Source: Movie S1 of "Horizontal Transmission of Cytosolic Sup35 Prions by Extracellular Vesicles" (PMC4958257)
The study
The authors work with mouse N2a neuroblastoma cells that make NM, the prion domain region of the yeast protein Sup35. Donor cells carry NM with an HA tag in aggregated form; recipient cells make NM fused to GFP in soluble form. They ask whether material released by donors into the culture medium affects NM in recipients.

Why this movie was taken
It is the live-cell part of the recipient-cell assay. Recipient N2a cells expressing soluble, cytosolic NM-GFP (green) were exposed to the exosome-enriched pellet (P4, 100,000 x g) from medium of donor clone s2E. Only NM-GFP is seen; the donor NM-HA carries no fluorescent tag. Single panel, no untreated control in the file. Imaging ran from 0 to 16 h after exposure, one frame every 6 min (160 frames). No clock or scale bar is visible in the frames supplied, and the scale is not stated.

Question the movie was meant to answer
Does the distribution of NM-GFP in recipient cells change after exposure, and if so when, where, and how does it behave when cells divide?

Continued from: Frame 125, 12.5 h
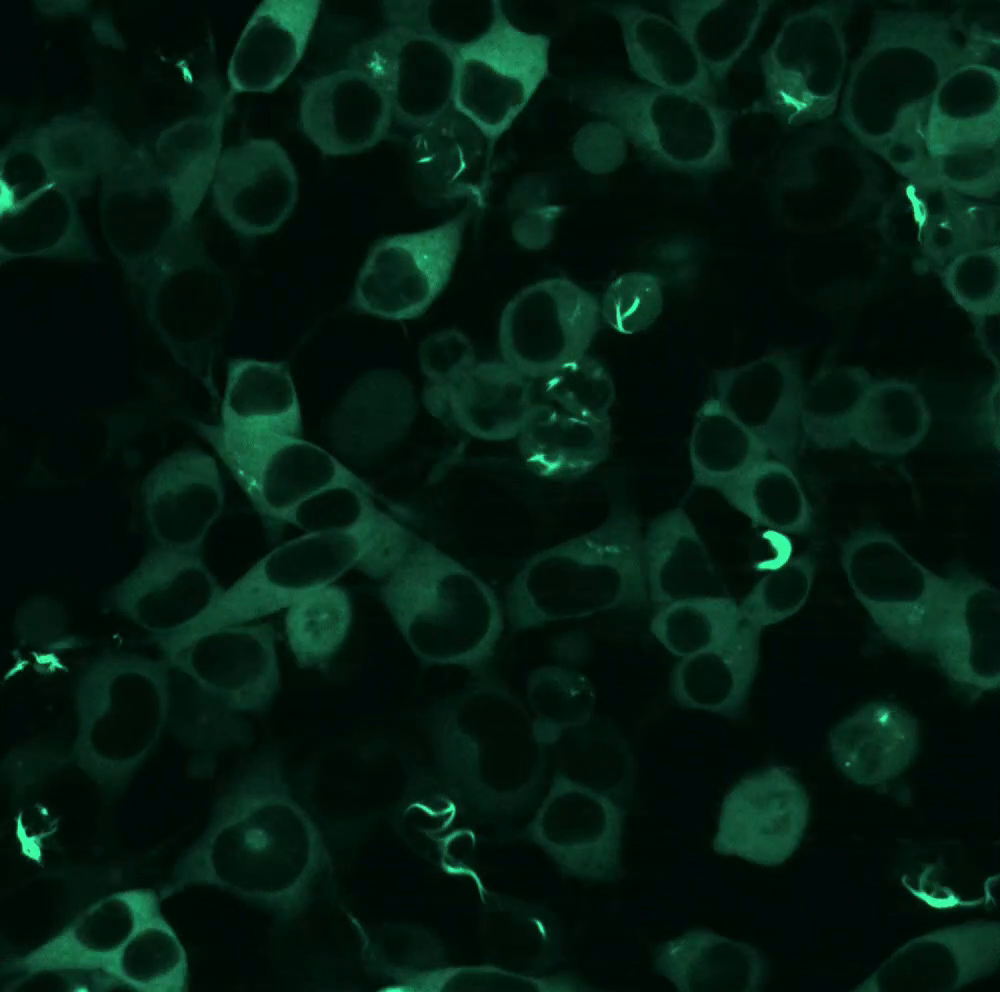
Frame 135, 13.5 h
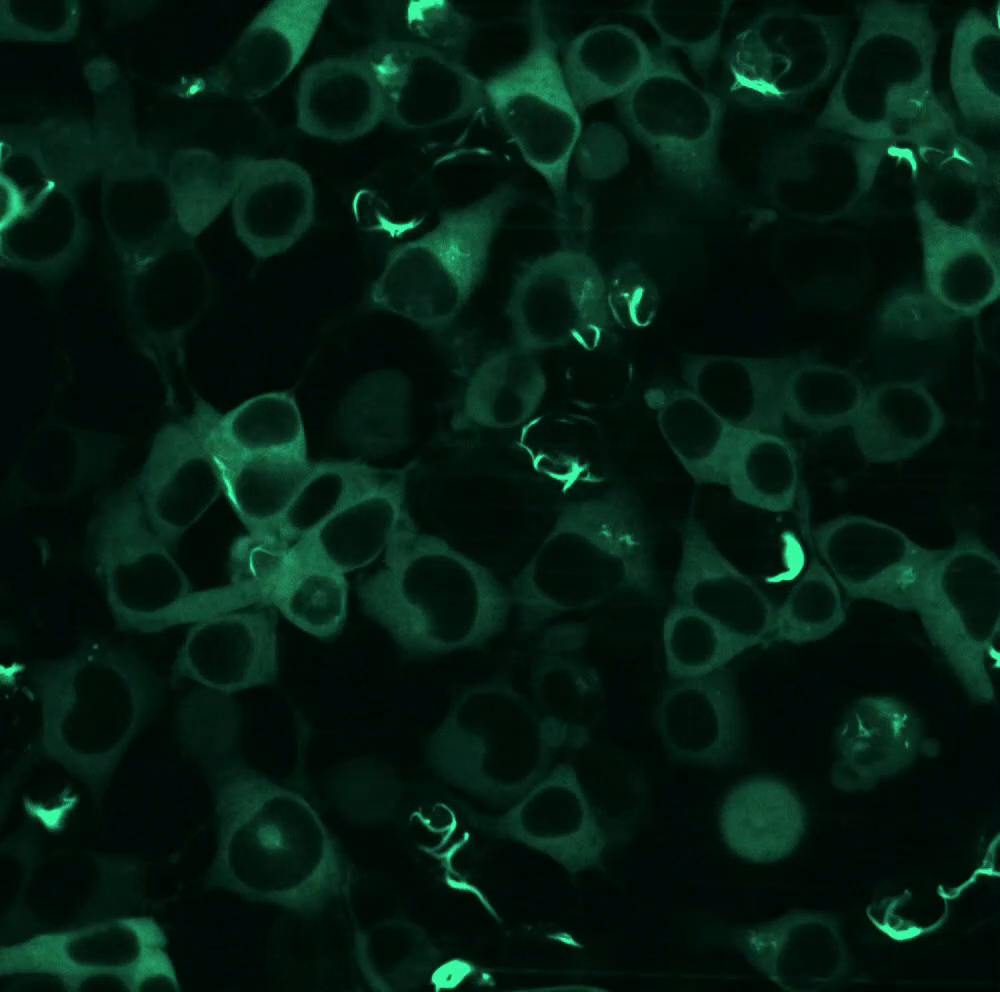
A second aggregate-bearing mitotic cell completes division, and both daughters keep NM-GFP fibrils. The cell near the top, in mitosis since 11.1 h, elongates at 12.5 h and is two cells by 12.8 h: one holds a thick bundle along its nucleus, the other branched fibrils. Dark nuclei return by about 13.0 h, and by 13.3-13.5 h both have almost no diffuse NM-GFP, as expected if inherited fibrils keep recruiting it.

Depletion can be quick elsewhere too. The two adjoining mid-field cells hold visible diffuse protein at 12.5 h but dim sharply by 12.7 h, and the upper one is near background by 13.1 h, though a focus change could exaggerate the first step; the lower one's strands join into a curved bundle. The upper-right cell extends fine loops around its nucleus as its cytosol dims.

In the central cluster, foci lengthen into a strand along a cell edge, and a separate streak appears by 13.2 h and curls into a hook, both amid abundant soluble NM-GFP. The cluster cell that rounded at 8.0 h and blebbed re-forms a nucleus by about 13.0 h, so it survives a long mitosis. At lower right, the aggregate-bearing mitotic cell and its foci-free neighbour both stay undivided.

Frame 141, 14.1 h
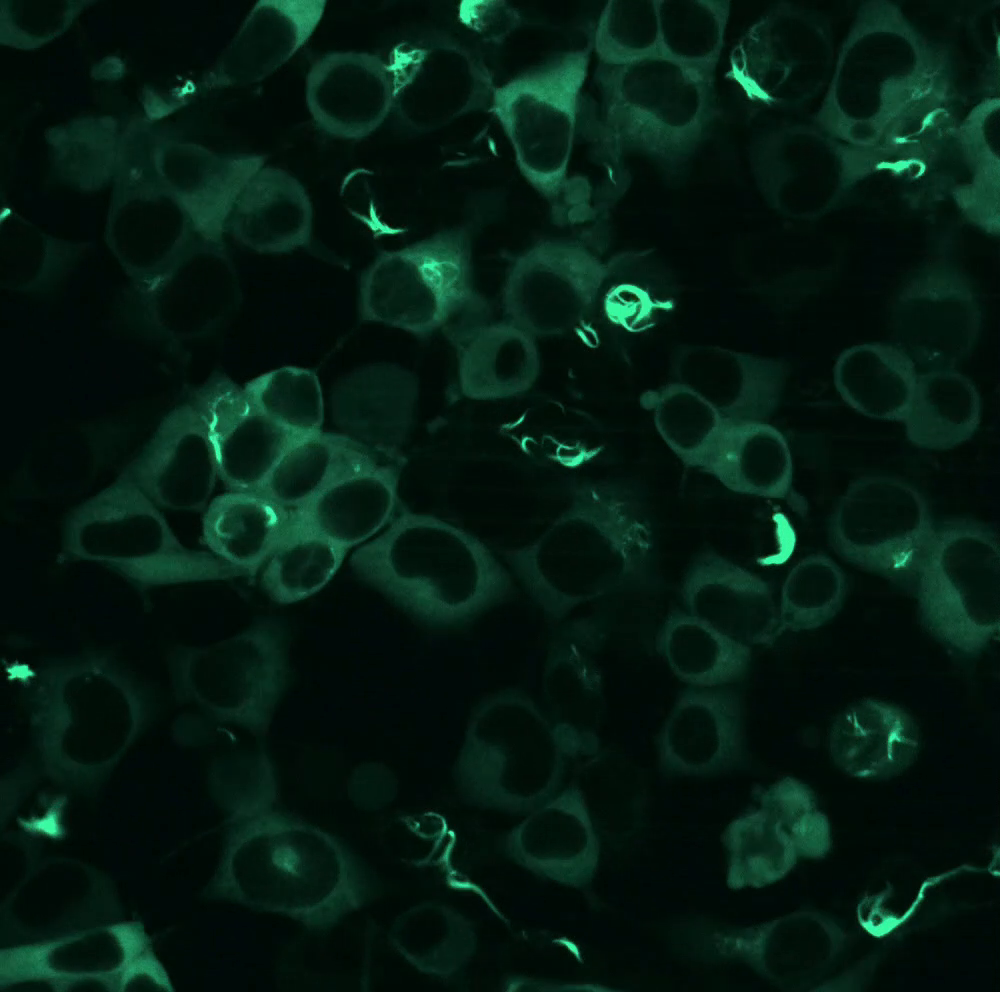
NM-GFP aggregation now moves from scattered foci to fibril networks in several recipient cells. Beside the nucleus of the tapered upper-mid cell, hazy specks become a tangle of fine, curved fibrils by 13.8-14.1 h, while its cytosol remains rich in soluble protein; an upper-left cell and a mid-field cell do likewise. In the central cluster, the hook brightens and lies along the nucleus of one rounded cell. The undivided converter right of upper centre, in mitosis since 10.6 h, goes further: its rods coil into a thick ring by 13.9-14.1 h, probably through bundling in a small, nearly depleted cell. The two adjoining mid-field cells also stay nearly dark; the upper one keeps little more than a small U-shaped bundle at its edge, and the lower one's bundle stretches along the cell. The old right-hand crescent barely changes.

The foci-free mitotic cell at lower right stays smooth until 13.6 h, then blebs into lobes from 13.7 h. This could be mitotic exit or death, since no separate daughters with dark nuclei are visible. Its aggregate-bearing neighbour, which entered mitosis earlier, stays round as its fibrils become rod-like. That reopens a possible aggregate-linked delay, but one pair cannot establish it.

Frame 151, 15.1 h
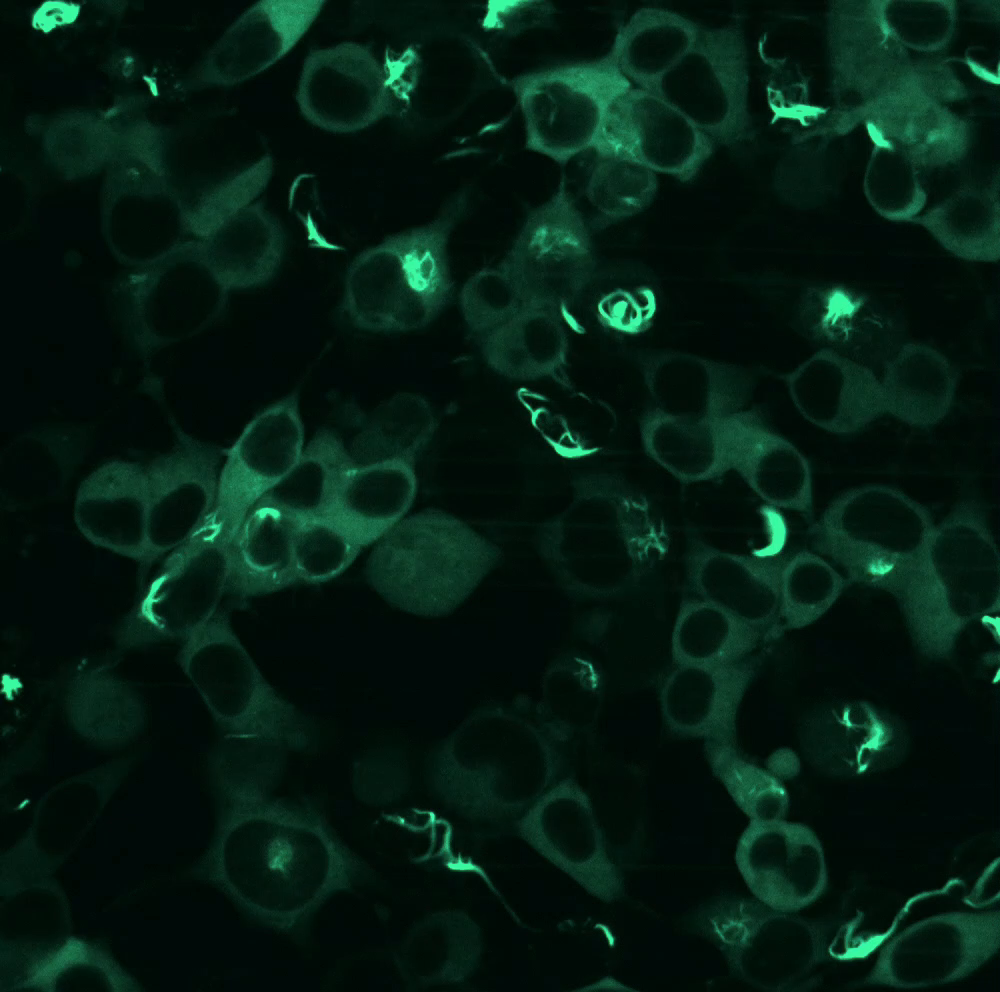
NM-GFP fibrils keep elongating and bundling in converted recipient cells. In the central cluster, the strand becomes a long bundle by 14.9 h as its cell slides out between neighbours; by 15.1 h it appears as a tangle and a thick arc along the nucleus. Fibril growth probably combines here with alignment by the stretching cell. In the converter above the cluster, the loose tangle compacts into a dense juxtanuclear knot, and in its neighbour on the right faint specks brighten into fine perinuclear fibrils from about 14.5 h.

The blebbing lower-right cell resolves into two unequal, probably daughter, cells with re-formed nuclei, so mitotic exit replaces the death I considered; the larger nucleus is lobed. Specks and a streak in the smaller cell may be early aggregation after division. The aggregate-bearing neighbour still lacks a nucleus: its rods merge while its diffuse NM-GFP dims, fitting continued recruitment or decline of the cell.

Beside the cluster, a foci-free cell loses nuclear exclusion between 14.9 and 15.1 h, probably entering mitosis.

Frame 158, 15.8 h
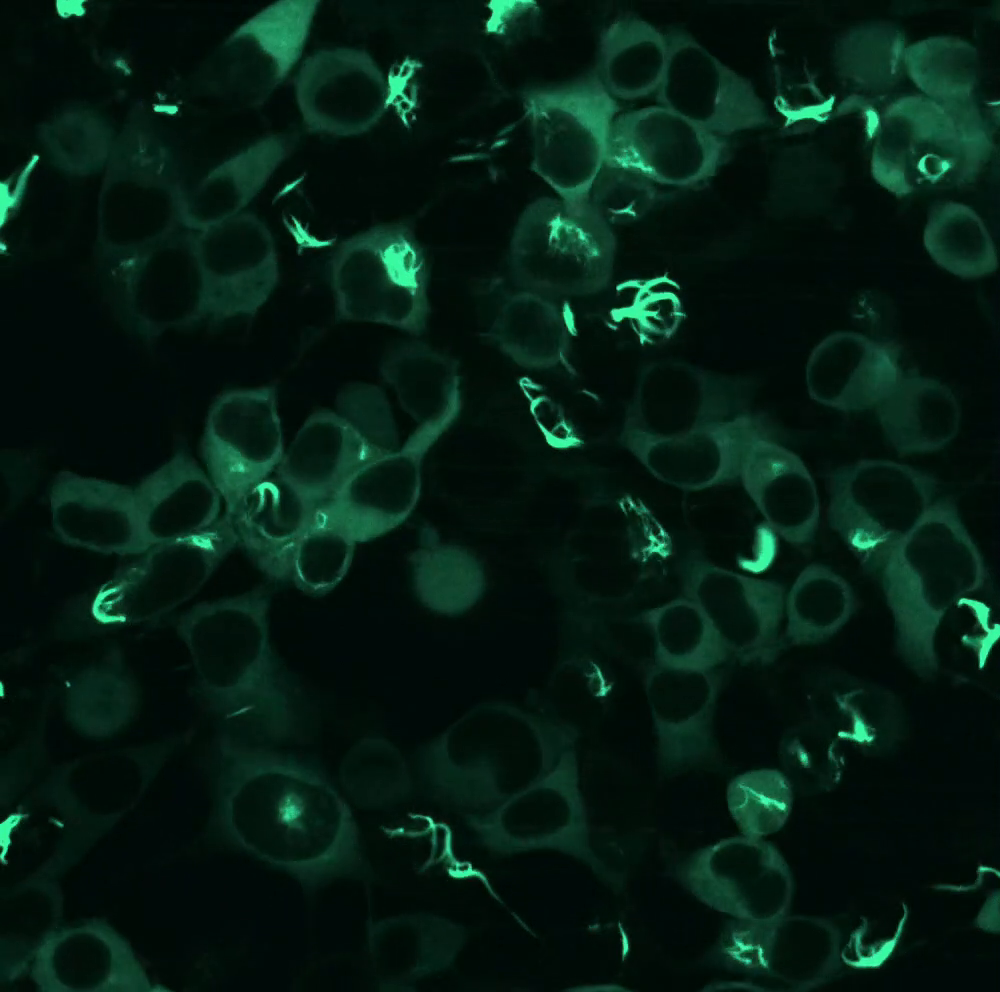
An aggregate-bearing mitotic cell now divides, and NM-GFP fibrils end up in both halves. At lower right, the cell nucleus-free since 11.7 h becomes lobed at 15.3-15.4 h; from 15.5-15.6 h a constriction separates a larger and a smaller body, and a beaded fibril strand spans the gap. Dark nuclear areas appear by 15.8 h. Division therefore came nearly 4 h after mitotic entry, against roughly 1.5 h in many foci-free cells here.

Recently formed aggregates also keep growing. The smaller daughter of the neighbouring foci-free division turns its specks and streaks into a branched rod by 15.8 h, making conversion there convincing, with soluble NM-GFP still plentiful. Foci in an upper-right cell form a small ring by 15.7-15.8 h, and another appears in the central cluster. The long-lived spot inside a lower-left nuclear outline becomes spiky and much brighter between 15.1 and 15.6 h, so NM-GFP probably assembles there too.

The foci-free cell beside the cluster rounds into a smooth sphere by 15.3-15.5 h, without cleavage. The upper-mid ring opens into a basket of thick strands, probably through rotation. One bright mid-right aggregate vanishes after 15.6 h, too abruptly for likely disassembly; it probably left focus.

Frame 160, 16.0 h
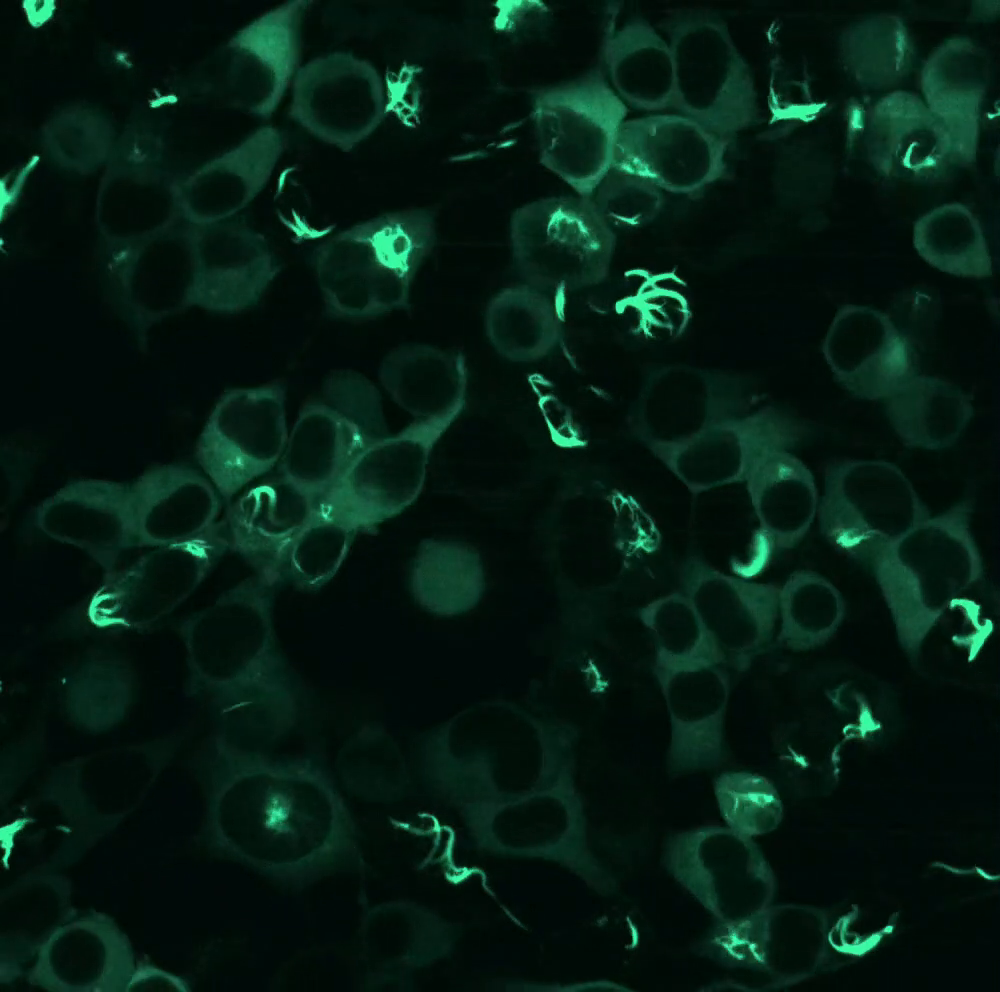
NM-GFP aggregates mainly rearrange in these last 12 minutes, and no new conversion is clear. In the upper-right cell, the small ring opens by 15.9 h into a hook, so it was probably a curled fibril bundle; rotation could also change its outline. In the converted daughter of the foci-free lower-right division, the rod becomes a thicker bar with a curved side strand, and the remaining NM-GFP looks less even. That fits continued bundling and recruitment, though the cell may simply have turned.

The two halves of the neighbouring aggregate-bearing cell stay apart, with dark nuclear areas in dim cytosol and fibrils in each, but a fibril strand still bridges them. Whether that bridge delays final separation cannot be seen. The foci-free sphere beside the central cluster stays undivided.

Recipients thus end as a mosaic: nearly depleted cells with thick bundles, early converters still rich in soluble protein, and diffuse cells. This fits asynchronous seeding followed by growth from each cell's own pool, but the movie cannot assign the seeds to the pellet.

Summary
Soluble NM-GFP initially fills the recipient cytosol and is largely excluded from nuclei (0 h). Its N domain can assemble into amyloid, so a fibril end can recruit the cell's own NM-GFP. The first conversion begins as juxtanuclear specks at about 2.3-2.6 h and becomes a bright strand by 3.6 h. A second cell has a persistent focus from about 2.8 h and a hook by 4.4 h. Conversion stays rare until about 9 h, then appears asynchronously in many more cells; the area of sharply bright NM-GFP rises about tenfold between 9.2 and 16 h. Foci lengthen into fibrils, branch and bundle. In several cells the diffuse NM-GFP falls to near darkness, which fits growth from a finite soluble pool; later, bundles mainly bend and rearrange.

Foci-free cells keep dividing. In mitosis, soluble NM-GFP floods the former nuclear space, whereas fibrils persist and are shared between daughters. By 16 h the recipients are a mosaic of diffuse cells, early converters and nearly depleted cells. Uptake, cytosolic entry and seed contact are invisible, and amyloid structure itself was not tested.

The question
Largely yes for when, where and division; no for cause. Distribution changes from smooth cytosolic signal to foci and fibrils, as comparing 0.0 h with 4.4 and 16.0 h shows. Onset is from about 2.3-2.6 h, cell by cell, usually in cytoplasm beside the nucleus or near the cell edge. Foci-bearing cells enter mitosis (8.0, 9.1, 11.1 and 11.7 h) and their aggregates persist. Three divide in view with fibrils in both daughters: a lower-centre cell at 11.2-11.3 h, one near the top at 12.5-12.8 h and one at lower right at 15.3-15.6 h. Shares can be unequal, and strands may bridge sisters. A mid-field pair at 12.1 h probably does the same. Transmission to both daughters was also seen in N2a cells making NM-GFP and exposed to NM fibrils (PMC6048315). Spontaneous aggregates occur in fewer than 0.3% of N2a cells making full-length NM-HA (PMC6048315), so the many conversions here favour seeding, but that is a different line; without an untreated control or labelled donor NM-HA, the movie cannot attribute conversion to the pellet.

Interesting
1. The long-lived spot within a lower-left nuclear outline stays near cytosolic brightness for about 13 h, then roughly doubles by 16.0 h and becomes spiky. Fibrils may have entered or formed in a cytoplasm-filled nuclear invagination; true intranuclear assembly is possible. I am moderately sure it converted, unsure of its compartment. Confocal z-stacks with a lamina marker would tell.

2. The first converter's aggregate changes shape from strand to crescent, but its area hardly changes from about 5 to 14 h. Growth may stop when soluble NM-GFP runs out, despite continuing synthesis, perhaps because turnover balances it. Moderate confidence, since part of the signal is saturated. Photobleaching and pulse-labelled NM would measure recruitment and turnover.

3. Many foci-free cells divide about 1.1-1.7 h after losing nuclear exclusion. The aggregate-bearing ones that divide in view take about 1.5, 2 and nearly 4 h, and one that enters at 10.6 h is undivided at 16 h. Yet cells without visible foci also stall: a mid-field disk for about ten hours before nuclei return at 11.6 h, and a central-cluster cell from 8.0 to about 13.0 h. Fibrils might hinder mitosis, but imaging stress could too. Low confidence; chromosome-labelled cells, with and without aggregates and at several light doses, would test this.

